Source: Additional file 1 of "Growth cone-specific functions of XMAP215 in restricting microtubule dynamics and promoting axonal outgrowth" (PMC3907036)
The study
The authors lower XMAP215, a protein known for promoting microtubule polymerization, in Xenopus laevis embryos by injecting an antisense morpholino at the two-to-four cell stage (about 70% knockdown in most experiments). They then dissect neural tubes, culture the explants on laminin-coated dishes, and use live imaging to study axons and growth cones.

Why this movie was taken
It follows individual axons growing from cultured neural explants over time, so that their behaviour can be compared between conditions. Left panel: control. Right panel: XMAP215 knockdown. Imaging is phase contrast with a 20x objective; there is no fluorescent marker, and grey levels show only the outline and optical density of the cells. Images were taken every 5 min, between 18 and 23 hours of culturing; the printed clock runs from 0 to 140 min. No scale bar is visible in the frames supplied.

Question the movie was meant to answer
How does the behaviour of axons and their growth cones over time compare between control and XMAP215-knockdown neurons?

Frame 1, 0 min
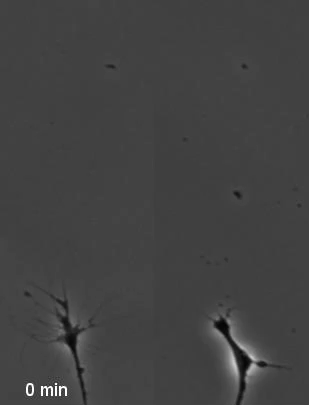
Each panel shows the distal end of a living axon extending from a Xenopus neural tube explant onto laminin. Its growth cone steers and advances it: actin-rich filopodia and lamellipodia probe the substrate and grip it through adhesion receptors, while microtubules bundled in the shaft splay into the central domain and send dynamic plus ends toward the periphery. Advance becomes lasting axon when microtubules and organelles fill the new territory and the rear consolidates into a shaft. XMAP215 speeds tubulin addition at plus ends in other systems, so lowering it tests how far outgrowth depends on that polymerization. Phase contrast shows neither polymer directly, so cytoskeletal state must be inferred from shape and behaviour.

At the start, the control growth cone is spread and actively exploring, with long, fine filopodia fanning ahead and to both sides of a dense core at the end of a slender shaft. The knockdown axon ends in a compact tip with only a few short protrusions. Its distal shaft is thick, and a thin side process carrying a swelling leaves a triangular widening, so it has either branched or kept an earlier protrusion. Its strong phase halo suggests a thicker, less flattened axon. One frame cannot tell whether either tip is advancing, paused or retracting, and these differences could reflect individual variation.

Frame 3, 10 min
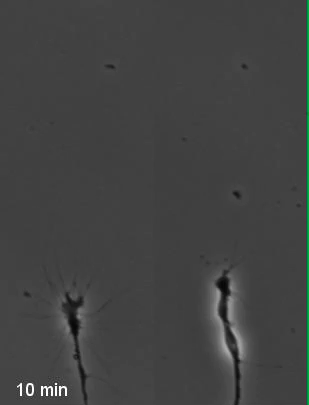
Both axons advance over these 10 min, but differently. The control growth cone moves its dense core forward into territory its leading process had already explored, while the filopodial front gains little. By 10 min it is a compact core with short lobes and a fan of long filopodia, and slender shaft has formed behind it. This fits engorgement and consolidation, with microtubules and organelles probably filling the area.

The knockdown axon withdraws its side process within the first 5 min, leaving a faint thread that is probably a retraction fibre, so this was not a stable branch. The triangular widening becomes a swelling in the shaft that shifts slightly forward, perhaps carrying reabsorbed cytoplasm, and the axon straightens as sideways tension is lost. Its tip narrows to a single forward process, then the dense end advances farther than the control core. Reduced XMAP215 has therefore not stopped this axon extending, although its tip stays compact, with few filopodia.

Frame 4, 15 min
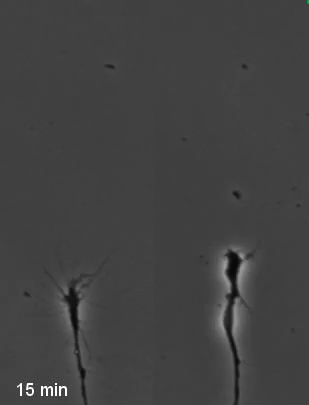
The control growth cone is narrowing and becoming more polarized. Its short lobes give way to a slim core that has edged forward, its broad fan of filopodia thins, and a lamellar strand with a long filopodium now extends ahead to one side. Adhesion and actin assembly are probably being favoured there, marking a possible next direction, while the rear continues to consolidate.

The knockdown axon again advances farther, roughly twice the control's core movement. Its dense end elongates and enlarges beyond a newly narrowed neck, so cytoplasm and organelles are probably flowing into the tip. The former leading process now sits at its side, so the dense body has not simply followed it. At the neck, near the earlier tip, a thin side process persists and has become more distinct, perhaps anchored by a retained adhesion. The shaft swelling now lies farther forward; it may have travelled or re-formed as cytoplasm redistributed. The strong halo suggests this axon remains thick and poorly spread despite rapid extension.

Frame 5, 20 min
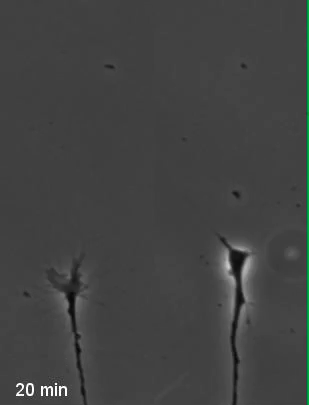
Both growth cones stop advancing their dense bodies and reorganize their leading edges. The control cone withdraws the lamellar strand and long filopodium on one side, so the possible next direction I suggested earlier did not hold. It instead spreads a thin, curved lamella on the opposite side and a narrow process ahead, probably through renewed actin assembly there, while its dense core stays almost in place behind them. This returns the cone from engorgement to exploration.

The knockdown axon's rapid advance pauses. Its end becomes a taut triangle, with the former side process reduced to a short point and a new, thicker process reaching forward from the other corner, as if adhesions at both corners were pulling on it. The shaft swelling disappears and the shaft slims, so its contents have probably redistributed, perhaps toward the neck. There the side process has largely withdrawn, leaving a triangular widening and faint remnants. This tip can still repolarize, but does so with few, coarse protrusions rather than a thin lamella.

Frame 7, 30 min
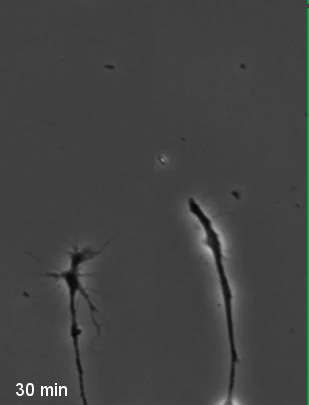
The knockdown axon resolves the competition between its two corners: the short point withdraws while the thicker process rapidly extends, mostly in the first 5 min, with a thin, faint tip. The old triangular end rounds up behind it. Over the next 5 min the tip hardly advances, but the process becomes thick and dense as the rounded body shrinks, so cytoplasm and organelles have probably flowed forward, perhaps with microtubules. The neck widening also flattens and the shaft straightens sideways toward the new heading, consistent with tension along a weakly attached shaft. Extension and steering thus persist with reduced XMAP215, though the new end is blunt, without an obvious lamella or filopodia.

The control growth cone gains less ground. Its curved lamella collapses, then a dense lobe forms ahead of the core and long filopodia radiate sideways. A beaded, forked process also grows backward from the core, perhaps an early branch or only exploratory.

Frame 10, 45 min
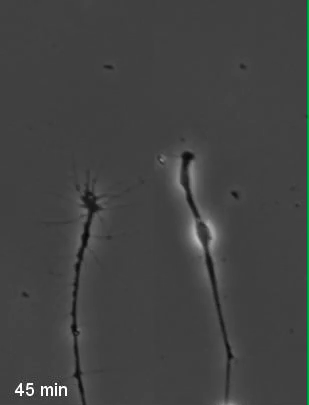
The control axon completes a clear cycle of protrusion, engorgement and consolidation, and now outpaces the knockdown axon. Its backward process withdraws by 40 min, so it was exploratory rather than a branch. The growth cone meanwhile sends a narrow lamellar process ahead; in the last 5 min its dense core jumps to near that process's former tip, leaving a thickened, beaded shaft with a few long filopodia. Microtubules and organelles have probably filled the new route, while the cone is again a compact core with radiating filopodia.

The knockdown tip regains a few thin protrusions by 35 min, so its blunt, filopodia-free form was temporary. At 40 min a thin process points forward, and by 45 min the dense tip occupies that position, bending the distal axon onto a new heading. Protrusion can therefore still guide advance with reduced XMAP215. Behind it, a nearly stationary swelling rounds up as the flanking shaft slims, probably from cytoplasm pooling or weak local adhesion.

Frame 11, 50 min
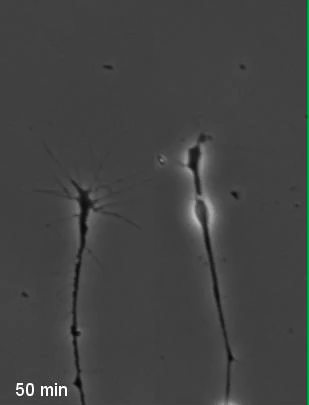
The control growth cone has returned from engorgement to exploration. Its dense core gains almost no ground but shifts slightly sideways and tapers into the thickened shaft behind it, so the newly filled segment is probably still consolidating. From this core, actin-rich filopodia lengthen ahead and to both sides, and a stout process forms at one front corner, a possible next heading.

The knockdown axon turns again. It sends a short process with a small, paler, apparently flatter end forward and toward the side away from the control axon, while the dense body stays behind. The distal axon swings the same way and loses most of its bend, leaving a thin side thread that is probably a lingering attachment. Pull from the new tip could straighten a weakly attached shaft like this, although release of older adhesions would look similar. The swelling, nearly stationary before, now moves forward and closes on the dense body, so its contents are probably being carried or drawn tipward.

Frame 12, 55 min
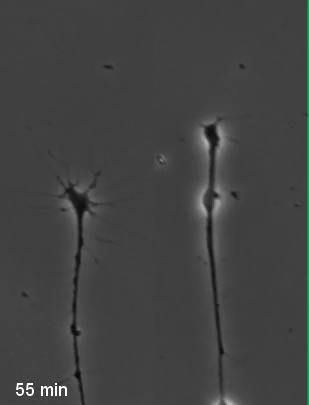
The knockdown axon turns its latest protrusion into lasting advance. Its dense body moves into the area reached by the paler process at 50 min and ends in a compact tip with a few short points and faint filopodia. The narrow, pale neck behind it becomes an even shaft, so cytoplasm, and probably microtubules, have filled in there. The side thread disappears, and the kink far back along the shaft shifts sideways as the axon straightens, suggesting that weak attachments yield to tension along its length. The swelling also moves forward and gains a stubby side process, but the tip moves farther, so it no longer closes on the dense body.

The control growth cone makes almost no forward progress but broadens. The stout corner process fills into a dense lobe, while a beaded process rises from the opposite corner, leaving two candidate headings. The shaft behind slims as its contents probably enter the cone, consistent with continued consolidation.

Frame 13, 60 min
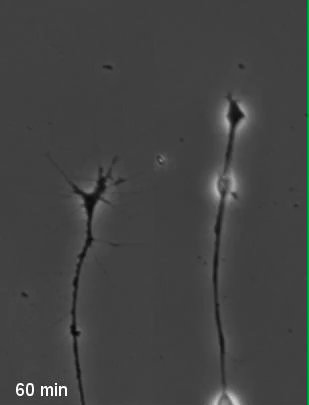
The control growth cone chooses between its two headings. The beaded process fills into a thick, dense arm with several short protrusions at its end, while the opposite lobe thins to a taper with one long filopodium, so the corner I thought was filling at 55 min has lost ground. The core shifts toward the winning arm and the distal shaft bends with it, hinged where side filopodia persist and probably anchor it. Adhesion and pull on that side, followed by entry of organelles and microtubules, would explain this turn.

The knockdown axon keeps advancing and veers the same way, toward the corner that carried a fine protrusion at 55 min. Its dense body becomes a diamond with one short process ahead. Much of the shaft swings sideways with it, again suggesting weak attachment. The swelling moves forward, loses its stubby side process and turns pale-centred, probably because it rounds up and thickens. Farther back, another phase-bright swelling or cell comes further into view.

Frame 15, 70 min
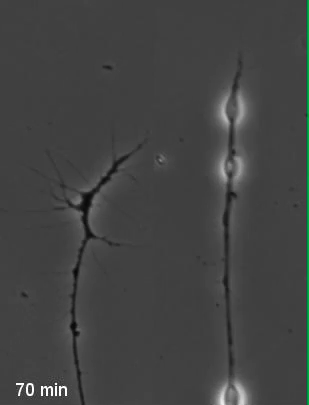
The control growth cone commits to the turn chosen at 60 min. By 65 min its arm has lengthened, with several short protrusions at the end; by 70 min most have gone, leaving a dense, tapered process that probably contains microtubules and organelles. The core has not followed, and puts out fresh filopodia on its opposite side. The side filopodium at the shaft hinge thickens on a triangular base while the shaft bows away, suggesting a tensed attachment or early branch.

The knockdown axon sends out a comparably long new process. By 65 min its dense body has rounded up, pale-centred, while a short process and what may be a faint, flat veil reach ahead. By 70 min a darker process extends to about the veil's front. As at 30 min, the former tip body lags, so shaft swellings may originate this way. The next swelling moves forward and shrinks, probably passing on cytoplasm. The distal shaft swings sideways and straightens until it meets a stationary fragment. That fragment has lain on the substrate since the start, so the axon did not shed it; the shaft slides over the laminin here rather than being pinned to it.

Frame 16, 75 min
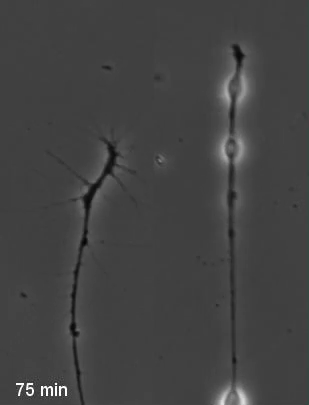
The control growth cone reverses part of the turn it seemed committed to at 70 min. The tapered tip pointing toward the knockdown axon withdraws, while the arm's base thickens and its dense end bends back toward the original heading, now ringed with short filopodia. Organelles and microtubules have probably entered only the base, and fresh actin protrusion is choosing a new direction. The hinge's side process shrinks to a faint thread and the bowed shaft straightens, so it was a tensed attachment rather than a branch.

The knockdown axon fills its new process: the faint, thin end becomes a dense, compact tip with short points, slightly farther forward. The former tip body persists as a swelling behind a short neck, supporting that origin for shaft swellings. It and the next swelling advance by similar amounts, more than the tip, while the rearmost stays nearly still. Near that rearmost swelling a small node also holds, at the site of the side process lost in the first 5 min, so this axon keeps at least one lasting attachment. The shaft ahead of it slims and straightens, as if stretched from that hold toward the tip; cytoplasmic transport alone could also shift the swellings.

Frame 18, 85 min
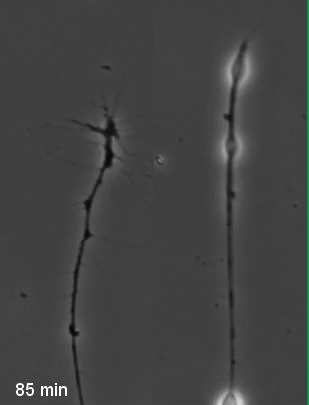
The control growth cone turns its exploration into lasting axon again, supporting the return to its original heading. By 80 min a thin, probably lamellar lobe reaches ahead; by 85 min dense material occupies that area, with fine filopodia in front and a new, stout process to one side. The former thick arm slims into shaft, as expected if microtubules and organelles have moved forward and its membrane has consolidated around a bundle. Farther back, the tensed attachment persists, its triangular base shifting slightly forward.

The knockdown axon reaches forward but does not hold the gain. At 80 min a small, isolated-looking tip lies ahead of a halo-bright swelling that has replaced the dense end; by 85 min that tip has given way to a faint thread and the swelling sits farther back. The earlier swelling either surged forward or slimmed as the end rounded up, so being left behind is not necessarily permanent. Weak adhesion or poor microtubule entry could explain the stall. A small knob appears on the shaft, while the next swelling barely moves.

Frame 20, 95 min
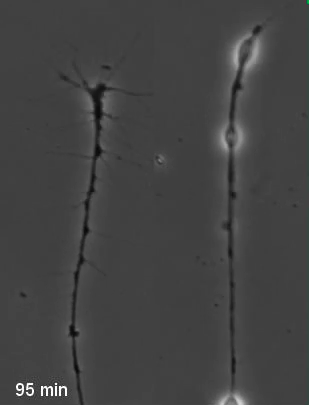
The control growth cone quickly repeats its cycle of protrusion and engorgement. A stout stem and a detached-looking paddle, probably a thin lamella on a faint stalk, reach ahead by 90 min. By 95 min the paddle is gone, and the core fills forward along the stem into a T-shaped front with opposing processes, leaving its next heading open. The rear dense body stays behind as a small node with side filopodia, and the bent shaft straightens. The old triangular attachment shrinks, so tension has probably pulled the axon straight as side grip weakened.

The knockdown axon recovers from its stall, but gains less than the control. Its swelling advances while a short dense tip extends beyond a narrow neck, veering away from the control. The shaft knob seems to travel forward faster than either swelling, suggesting that packets of cytoplasm or organelles still move along the axon. The next swelling advances only after 90 min, so the shaft does not move forward uniformly.

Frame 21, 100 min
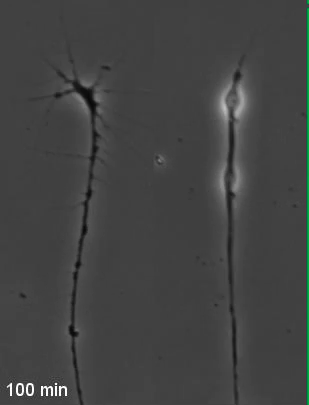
The knockdown axon retracts abruptly, losing far more than its last gain, so the recovery at 95 min did not last. Its tip and both distal swellings slip back by similar distances past stationary substrate debris, and the rearmost swelling leaves the field toward the explant. The swellings draw only slightly closer and the shaft stays straight, so much of the axon slides back as a unit, with most shortening probably nearer the explant. The small node that had held at the old side-process site is no longer distinct there, and the thin shaft around it thickens. The axon has therefore probably lost its shaft anchorage as well as its grip at the tip, and a stretched shaft has recoiled. Actomyosin tension could drive this; fewer microtubules resisting it might contribute, and which attachment failed first cannot be told at this frame interval. A faint thread along the former path is probably a retraction fibre.

The control growth cone holds its ground and settles its T-shaped choice. Its core bends away from the knockdown axon, where two beaded processes persist, while the opposite process thins to a thread. The rear node slims as its contents probably join the core, and many fine side filopodia may help anchor the shaft.

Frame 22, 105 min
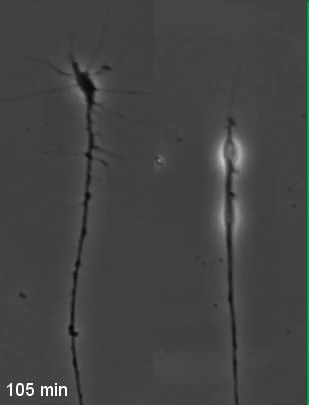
The knockdown axon keeps retracting, so the slip at 100 min was the start of a sustained withdrawal. Its tip, its leading swelling and a small side bump behind it slide back together, past a dark fragment that stays fixed on the substrate. The rear swelling moves less and flattens, so the distal segment shortens somewhat, though most shortening still lies nearer the explant. The shaft stays straight rather than buckling, which suggests tension takes up the slack, probably through actomyosin contraction with too little opposing microtubule support or adhesion. The blunt tip leaves only a faint thread, probably a retraction fibre.

The control growth cone instead edges forward. One tapered process darkens and leads while the two beaded processes thin into fine filopodia, so their area was not filled. Long filopodia radiate on all sides, and some flanking the shaft lengthen or thicken. Nodes farther back stay put, consistent with a consolidated, well-anchored axon.

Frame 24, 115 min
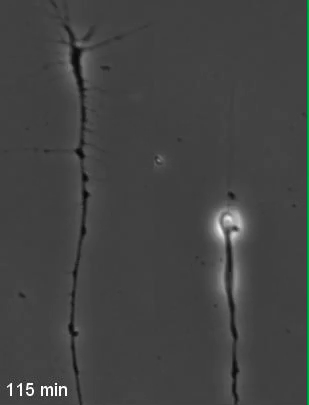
The knockdown axon collapses. Its retraction first pauses, and by 110 min the tip, leading swelling and side bump edge forward, so the withdrawal I called sustained at 105 min was not continuous. In the next 5 min the distal axon pulls back past the stationary fragment, leaving a long, thin thread, probably a retraction fibre. The tip and leading swelling become one rounded, phase-bright bulb, still carrying a bump, while the rear swelling flattens into a thick shaft. The proximal shaft now undulates, so shortening has created slack. Sudden adhesion failure followed by elastic or actomyosin-driven recoil fits this speed; too few microtubules resisting compression may contribute.

The control growth cone advances steadily. Its dense core fills forward along the tapered leading process, which keeps reaching ahead, while a long side filopodium probes toward the knockdown axon. Slender shaft forms behind, fringed with short filopodia. One proximal node thickens and shifts sideways toward its long filopodium, probably under lateral tension, while rearmost nodes stay anchored.

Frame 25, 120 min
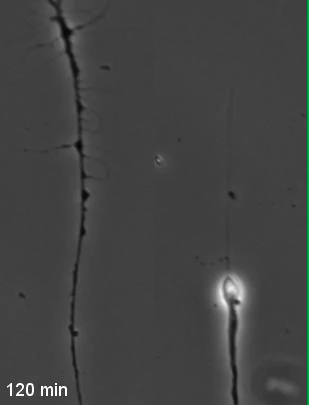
The knockdown axon retracts again with no sign of recovery, sliding back somewhat less than in the 5 min collapse before it but still fast. Its bulb, bump and thickened distal shaft slide back together, and the shaft undulations move rearward rather than piling up, so the axon is again being pulled in mainly nearer the explant. The thread left behind now runs from beyond the stationary fragment to the bulb, supporting its identity as a retraction fibre. The bulb tapers toward it, so this tether probably still pulls but cannot hold the axon. Actomyosin contraction outweighing weak adhesion is the likeliest cause; weaker microtubule resistance remains possible.

The control growth cone keeps advancing, its leading end now leaving the field. Dense core material moves forward and veers away from the knockdown axon, while the long filopodium reaching toward that axon shortens and curves. The former core slims into shaft. A mid-shaft node slides forward as its side filopodium shortens and thickens near its base, whereas rear nodes stay fixed, so the newer shaft is less firmly anchored.

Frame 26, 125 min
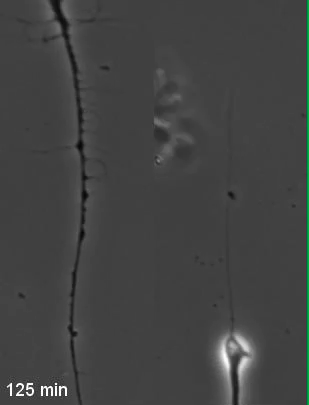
The knockdown axon continues to collapse, its bulb and thick distal shaft sliding back together toward the explant, a little less far than in the previous interval, so the recoil is slowing. The bulb stays tapered into a longer, more distinct thread whose far end has not moved, so one distal attachment still holds. A small bead on the thread has travelled back with the bulb, keeping nearly the same spacing. The near part of the tether is therefore probably being pulled and stretched, rather than simply left on the laminin. The side bump draws out into a short, pointed process, which could be renewed actin protrusion or a new drag point; neither stops the retraction.

The control axon consolidates behind its growth cone, now beyond the field. Its leading node slims as its contents probably move forward, while new filopodia flank the shaft. The mid-shaft node now holds still, although its side filopodium thins and its base shrinks, so other adhesions probably anchor it.

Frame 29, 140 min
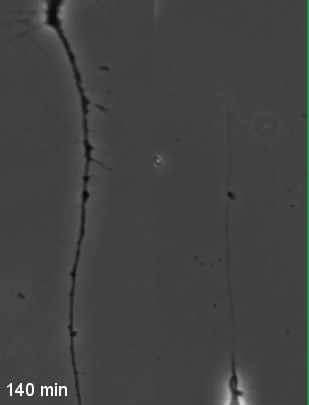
The knockdown axon retracts in steps rather than continuously. By 130 min the pale swelling slides back, but a dense process spans the gap to the tether and its tip nearly holds position. By 135 min that process thickens and the side bump edges forward, so the tether probably resisted contraction briefly while cytoplasm filled the stretched end. In the last 5 min the tip and bump slip back again and the swelling leaves the field. The outermost stretch of the retraction fibre is no longer visible from 130 min, so it has broken, let go or become too thin to see, but the rest keeps its place and still reaches the axon. Earlier, this axon extended well, so reduced XMAP215 did not prevent growth; its advance simply was not kept, perhaps because adhesion and microtubule support were too weak.

The control axon stays anchored. Dense material gathers into an angular body with radiating filopodia at the field edge, either a rear node refilling or the growth cone slipping back. Mid-shaft nodes shift sideways as one filopodium fades and thicker ones form opposite, suggesting changing lateral tension, while rear nodes stay fixed.

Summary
A growth cone advances an axon by repeating three steps. Actin-based protrusions explore and grip laminin, dense cytoplasm (probably with microtubules and organelles) fills the favoured path, and the rear consolidates into shaft. The control axon repeated this cycle, exploring several headings and withdrawing most of them. It filled its path clearly at 45 and 85–95 min, partly reversed a turn at 75 min, and reached the field edge by 120 min with nodes farther back still in place.

By 70 min the knockdown axon's tip had gone roughly 1.6 times as far as the control's, through coarse processes from a compact tip, while its distal shaft straightened and swung sideways. Farther back, the shaft kept a hold where a side process had been lost in the first 5 min. The axon stalled at 80–85 min and recovered briefly. From 100 min, when that hold was no longer visible, it retracted in steps to 140 min, fastest at 110–115 min. It ended behind its starting position, leaving a long thread. Contraction probably overcame adhesion, perhaps with less microtubule support.

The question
The movie answers this partly. These two axons clearly differ. The control growth cone stays richly filopodial, pauses and turns, but keeps its gains (45, 105, 140 min). The knockdown axon has a compact tip with few protrusions, extends faster early on (0–70 min), then retracts completely past its starting point (100–140 min). Its fate therefore differs more in persistence than in ability to extend or steer.

One axon per condition cannot show that XMAP215 loss caused this. Spontaneous retraction, axon type or health could also explain it. A link is plausible: in Xenopus neurons, lowering the XMAP215 partner TACC3 slows outgrowth and raises retraction about fivefold (PMC5312526), and the mammalian XMAP215 relative limits microtubule catastrophe and supports outgrowth (PMC4485311). The study's EB1 movie still shows growing plus ends in a knockdown growth cone, and its legend reports faster comets, so a simple lack of polymerization should not be assumed. Phase contrast shows neither microtubules nor adhesions, and the control tip leaves the field late.

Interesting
1. The knockdown axon seems to be held at few places. Its distal shaft swings and straightens (45–70 min), yet a node at the old side-process site holds to 95 min and is lost by 100 min, when the axon slides back and the thin shaft there thickens. Recoil of a stretched axon after losing a few anchors is likely (moderate confidence); the order of tip and shaft release is unknown. Interference reflection or paxillin-GFP TIRF at shorter intervals, with denser laminin as a rescue, would test it. Blebbistatin, plus tubulin imaging, would separate contraction from lost microtubule support.

2. Pale-centred, phase-bright swellings form where the former tip lags and move along the knockdown axon (45–105 min). They may be pooled cytoplasm stalled by disordered microtubules, or, for the rearmost, which stays near one place from 30 to 95 min, an attached cell (low confidence). A nuclear dye, labelled mitochondria and EB1-GFP would distinguish these.

3. Most of the retraction thread stays in place through 140 min, although its outermost stretch disappears from view by 130 min, and the near end probably stretches with a bead on it (120–125 min). Some distal adhesions therefore outlast the collapse (fairly confident), and the thread might guide regrowth (speculative). Actin and tubulin labels, laser cutting and longer imaging would test its composition, tension and later use.

